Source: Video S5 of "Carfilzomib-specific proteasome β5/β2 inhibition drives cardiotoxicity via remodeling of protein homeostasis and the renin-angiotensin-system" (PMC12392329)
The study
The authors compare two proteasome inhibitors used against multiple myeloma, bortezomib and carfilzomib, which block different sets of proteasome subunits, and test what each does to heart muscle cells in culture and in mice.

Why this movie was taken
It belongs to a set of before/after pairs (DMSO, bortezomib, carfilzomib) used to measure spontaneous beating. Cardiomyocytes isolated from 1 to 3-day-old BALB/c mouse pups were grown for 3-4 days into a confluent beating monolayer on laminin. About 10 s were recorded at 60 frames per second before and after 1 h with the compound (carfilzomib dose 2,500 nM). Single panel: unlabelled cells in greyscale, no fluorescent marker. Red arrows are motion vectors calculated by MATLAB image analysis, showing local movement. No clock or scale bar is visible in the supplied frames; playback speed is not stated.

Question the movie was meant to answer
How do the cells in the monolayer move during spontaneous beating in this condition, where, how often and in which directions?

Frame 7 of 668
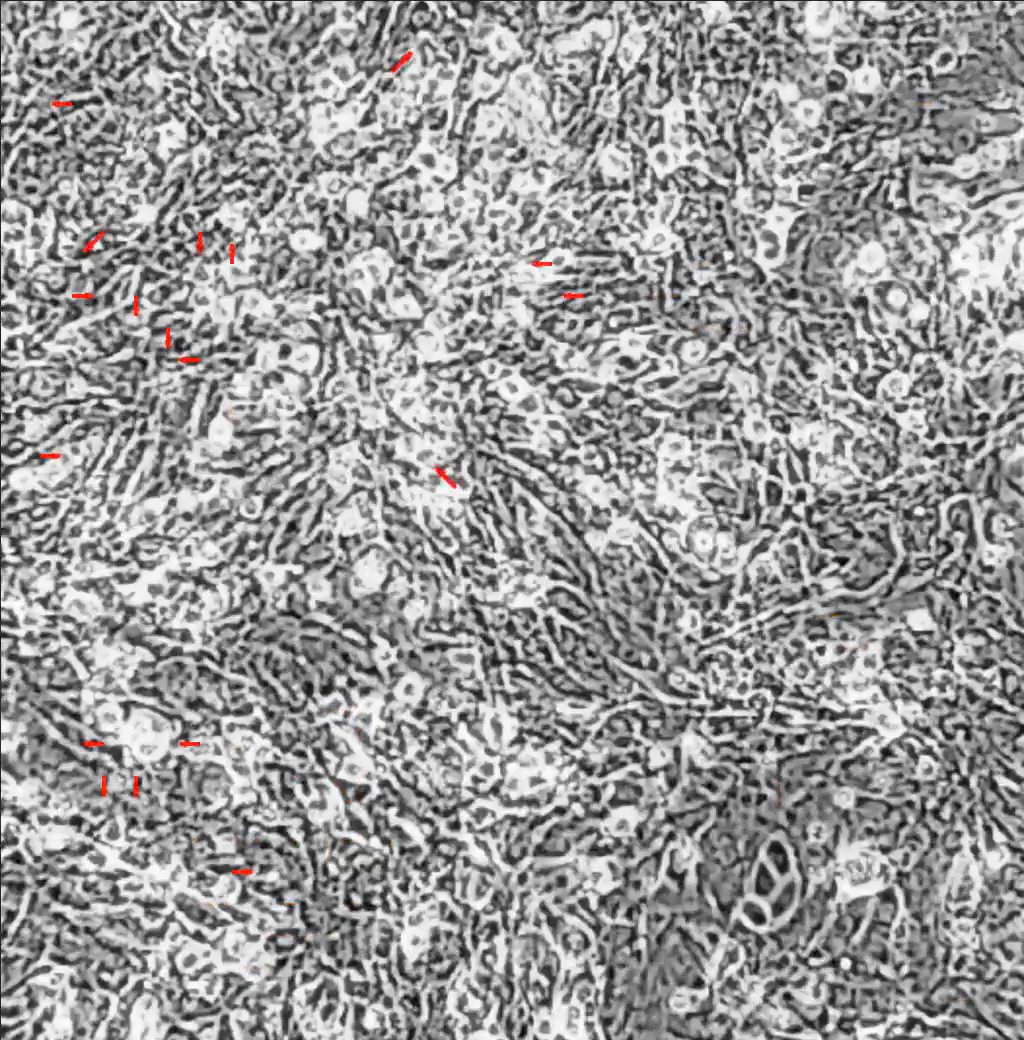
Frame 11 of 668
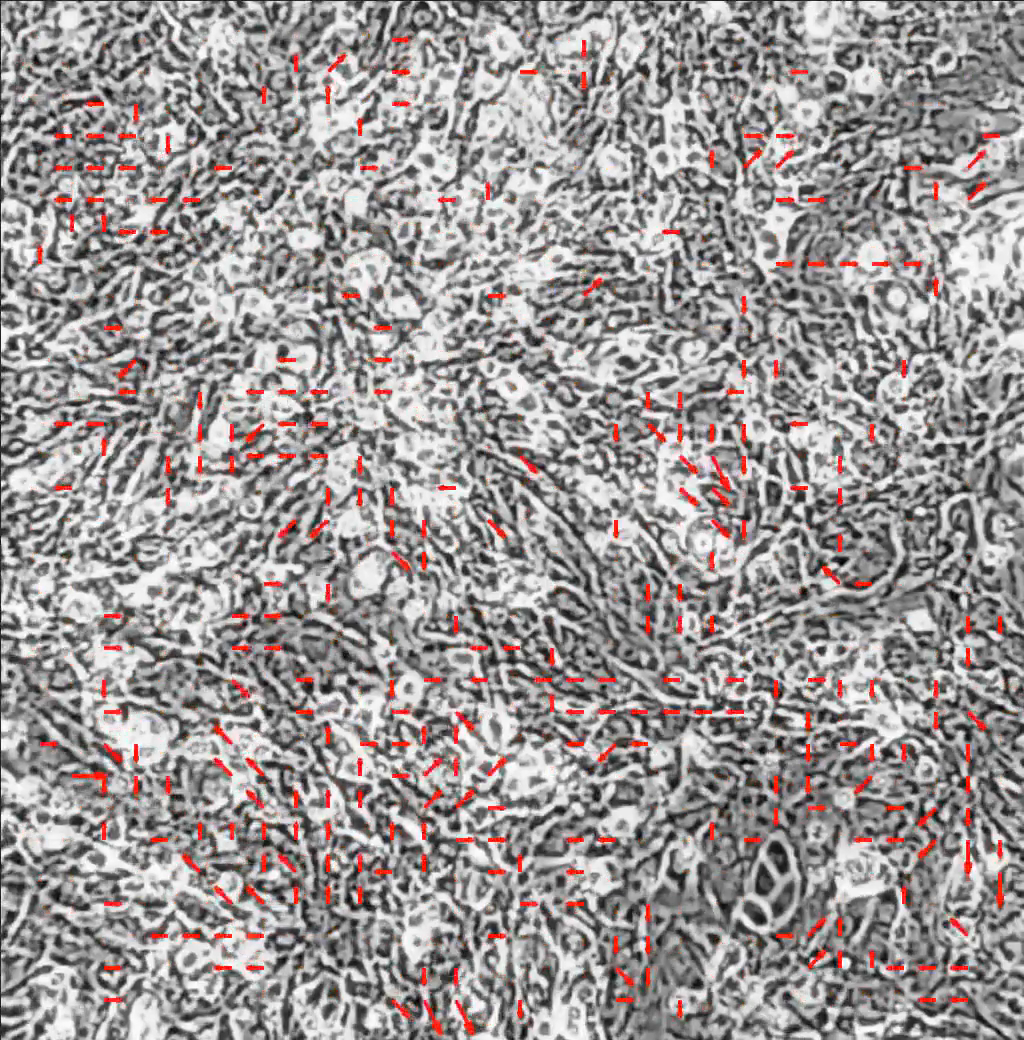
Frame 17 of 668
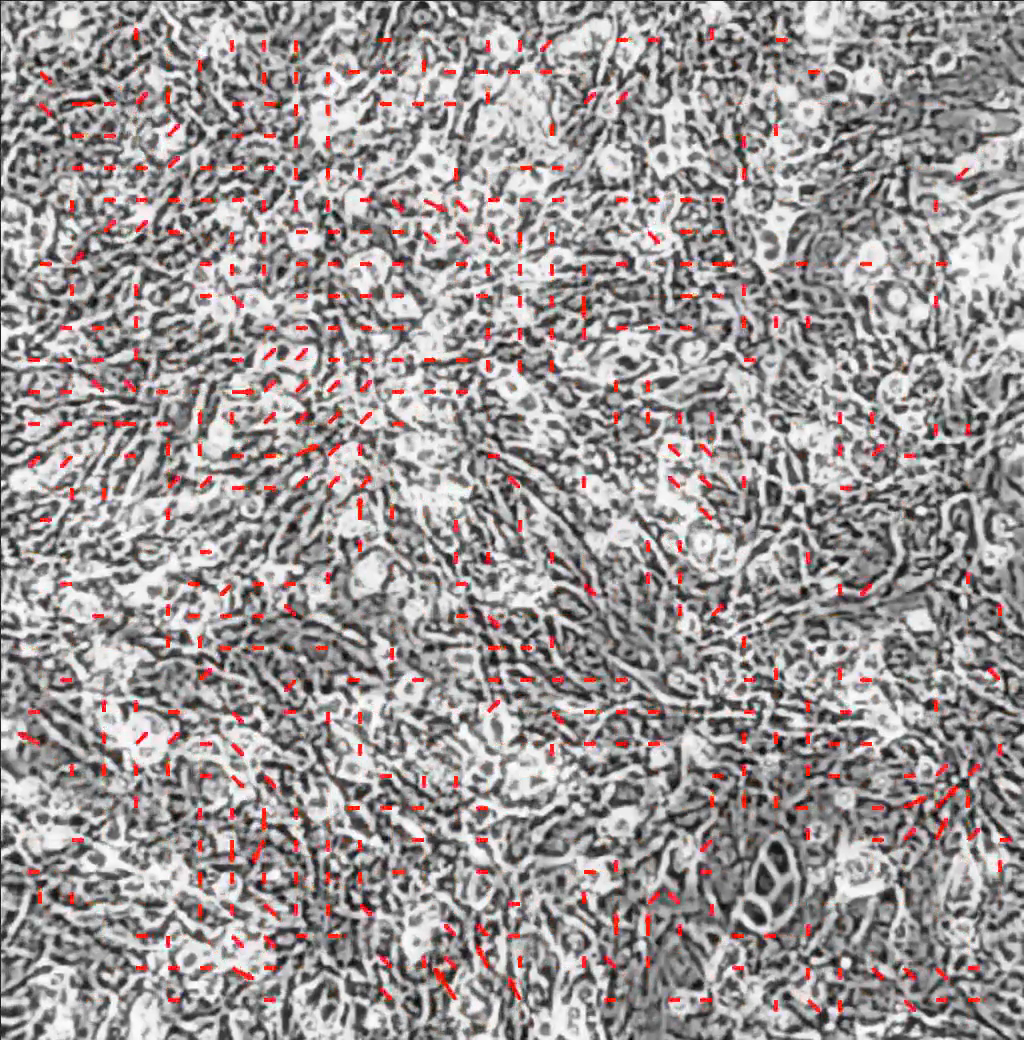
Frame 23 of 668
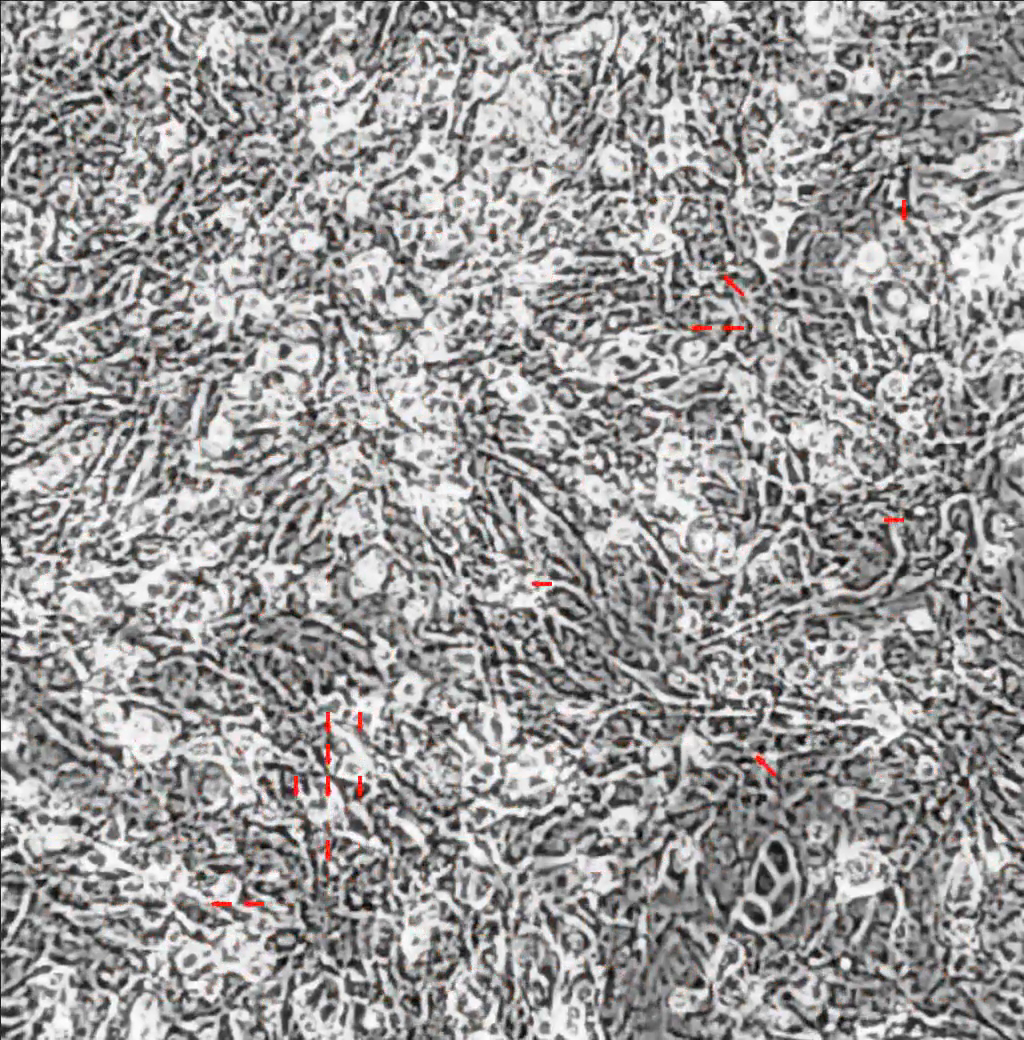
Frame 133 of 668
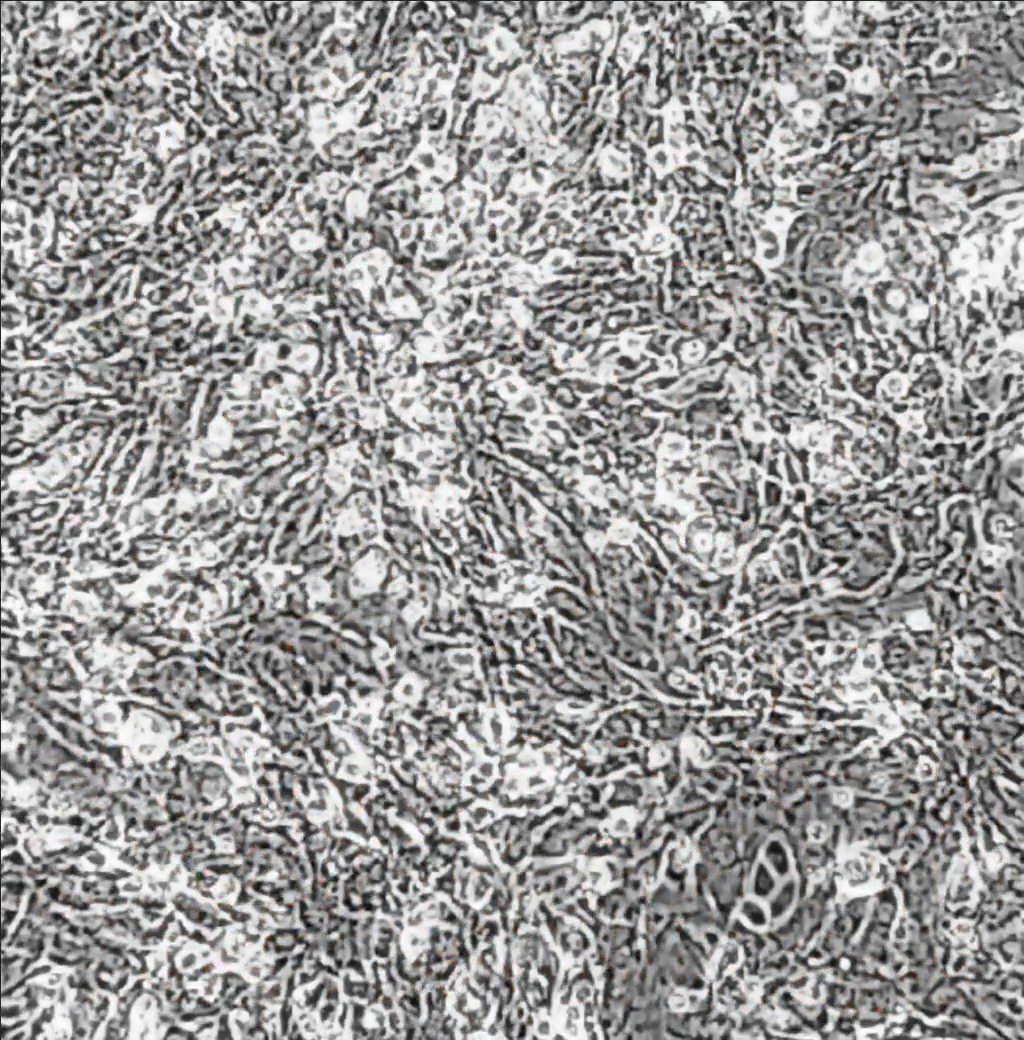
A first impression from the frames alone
Relaxation is spread out in time much more than activation. In the frames, motion spans nearly the whole field within about three frames of onset. Recoil is first dense on the early side (frames 17, 191, 343, 628). It is then left mainly in patches on the opposite side and in one lower bundle (frames 20, 172, 324, 476, 609). Full settling takes several more frames, so the spread in recoil is several times the 10-20 ms activation lag. Conduction delay alone would shift contraction and relaxation equally, so contraction duration or mechanical load probably differs between regions. In heart tissue, dispersion of repolarisation or calcium removal favours re-entry, which makes it a useful readout for a cardiotoxicity study. Elastic drag by neighbours could produce the same pattern without any calcium difference.

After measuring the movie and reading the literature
Heart cells contract together but relax unevenly
In a beating sheet of newborn-mouse heart cells, patches start to contract almost together but let go at times spread about three times more widely, in the same patchy map beat after beat; why they do so is untested.

What causes the effect could not be tested: that needs calcium or voltage imaging, with and without a contraction blocker. What can be seen is that the sheet starts to contract nearly as one but does not let go as one.

I ignored the red arrows, which are thresholded and near-quantised, and tracked the cell texture against each beat's own resting frame. A test shift was recovered to about 0.01 half-resolution pixel. Across 1,099 sites and 28 folded beats, half-contraction times had an interquartile range of 8.7 ms and half-relaxation times 30.7 ms, with noise near 1 ms. The relaxation map was the same in odd and even beats (0.99), so it is a fixed property of the tissue over 10 seconds. Conduction delay alone predicted 8.7 ms.

The wider raw spread appears in 5 of 5 beating movies, by 1.8 to 4.5 times, and in local shortening in 5 of 5. It is not specific to carfilzomib.

Three results go against a simple reading. First, relaxation is slower, and slowness turns any disturbance into a larger timing difference. Dividing by transition width cuts the excess from 3.5 to 1.7-fold in the main movie and removes it in mmc14. An amplitude-matched check still shows asymmetry in 4 of 5 movies; in the main one the displacement pattern matches the plateau at 0.944 on the way up and 0.735 on the way down. Second, the first reader's geography is mostly wrong: early-activated sites relax only about 5 ms sooner than late ones, and the map is patchy, although late arrows shift slightly to the right. Third, displacement and local shortening at the same site agree weakly (0.29), so motion does not show which cells are still active.

The best explanation, at about 55%, is that patches differ in how long they stay active and pull on one another. Adjacent myocytes in intact mouse heart are known to differ by 30-60% in calcium decay. Unequal stiffness or viscosity remains a serious rival. Any link to re-entry is untested.

The paper reduces its vectors to velocities and their quotient; no timing map was found in Figure 1, Figure S1 or the passages read. I did not open Figure 2, whose panel E uses these cells in another experiment. Human stem-cell sheets were already reported to relax in an order different from excitation (PMC7511828). What is new is the patchy map and the measured spread in mouse cells: a new example of known behaviour.

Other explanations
1. Mechanical or viscous heterogeneity with uniform calcium (fibroblast patches, substrate friction, unequal stiffness). About 30%. For: similar numbers of sites shorten and stretch, so much motion is passive; movement past the resting position is commoner during relaxation than before onset in mmc11-13 (12.9 vs 1.0%, 27.9 vs 5.4%, 7.5 vs 0.3%). Against: not so in main (2.3 vs 2.6%) or mmc14 (2.1 vs 6.8%). Test needed: calcium dye with and without blebbistatin; not possible here.
2. The slower waveform exaggerates a similar perturbation. Real as a contributor, about 10% as the whole cause. For: excess falls from 3.5 to 1.7-fold in main and to about 1 in mmc14. Against: amplitude-matched field shape still asymmetric in 4 of 5.
3. Focus or phase-halo change as cells thicken. About 3%; not tested.
4. Arrow threshold or autoscale, sampling or compression. About 2%: arrows were masked out; twofold decimation of mmc11-14 left the IQRs almost unchanged.
5. Conduction delay alone. Excluded in 5 of 5 by the surrogate.

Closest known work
Nearest: PMC7511828 (opened). Motion vectors with field potentials in human stem-cell heart sheets: during spontaneous beating, contraction was a synchronous movement with variable excitation-contraction intervals, while relaxation spread from centre to periphery, attributed to faster calcium uptake or passive stretch. Same: relaxation follows a different spatial order from activation in a beating monolayer. What is left as new: mouse neonatal cells, a patchy rather than centre-out map, and a site-by-site comparison of timing spread, which the passages I read do not give.
PMC4290493 (opened): intact mouse heart; adjacent myocytes vary by 30-60% in calcium decay constant. Same: local heterogeneity of recovery. Differs: calcium, not motion.
PMC4821177 (opened): review of mechanically interacting heterogeneous myocardium (muscle duplex), including shifts from unequal contraction and relaxation velocities. Same concept; no monolayer map in the passages read.
Seen in search only, not opened: PMC11327019 (asynchronous sarcomere movement), PMC4490343 (optical-flow drug screen).

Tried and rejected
A single fixed resting frame was unusable: difference from frame 3 rises steadily through the movie, so each beat got its own reference plus a closing correction. First site statistics were inflated by bad upstroke fits (half-contraction SD 32 ms, noise 29 ms); later figures use sites reproducible within 10 ms, so their split-half values are partly selected. Movement past the resting position, as a sign of tugging neighbours, was mixed: raised in mmc11-13, not in main or mmc14. Direct comparison of the field at half-contraction and half-relaxation gives 0.715 in main and 0.687 in mmc14, so mmc14 also changes pattern by that test, though not relative to its plateau. Drug effect not tested: one movie per condition, and mmc16 has no beats.

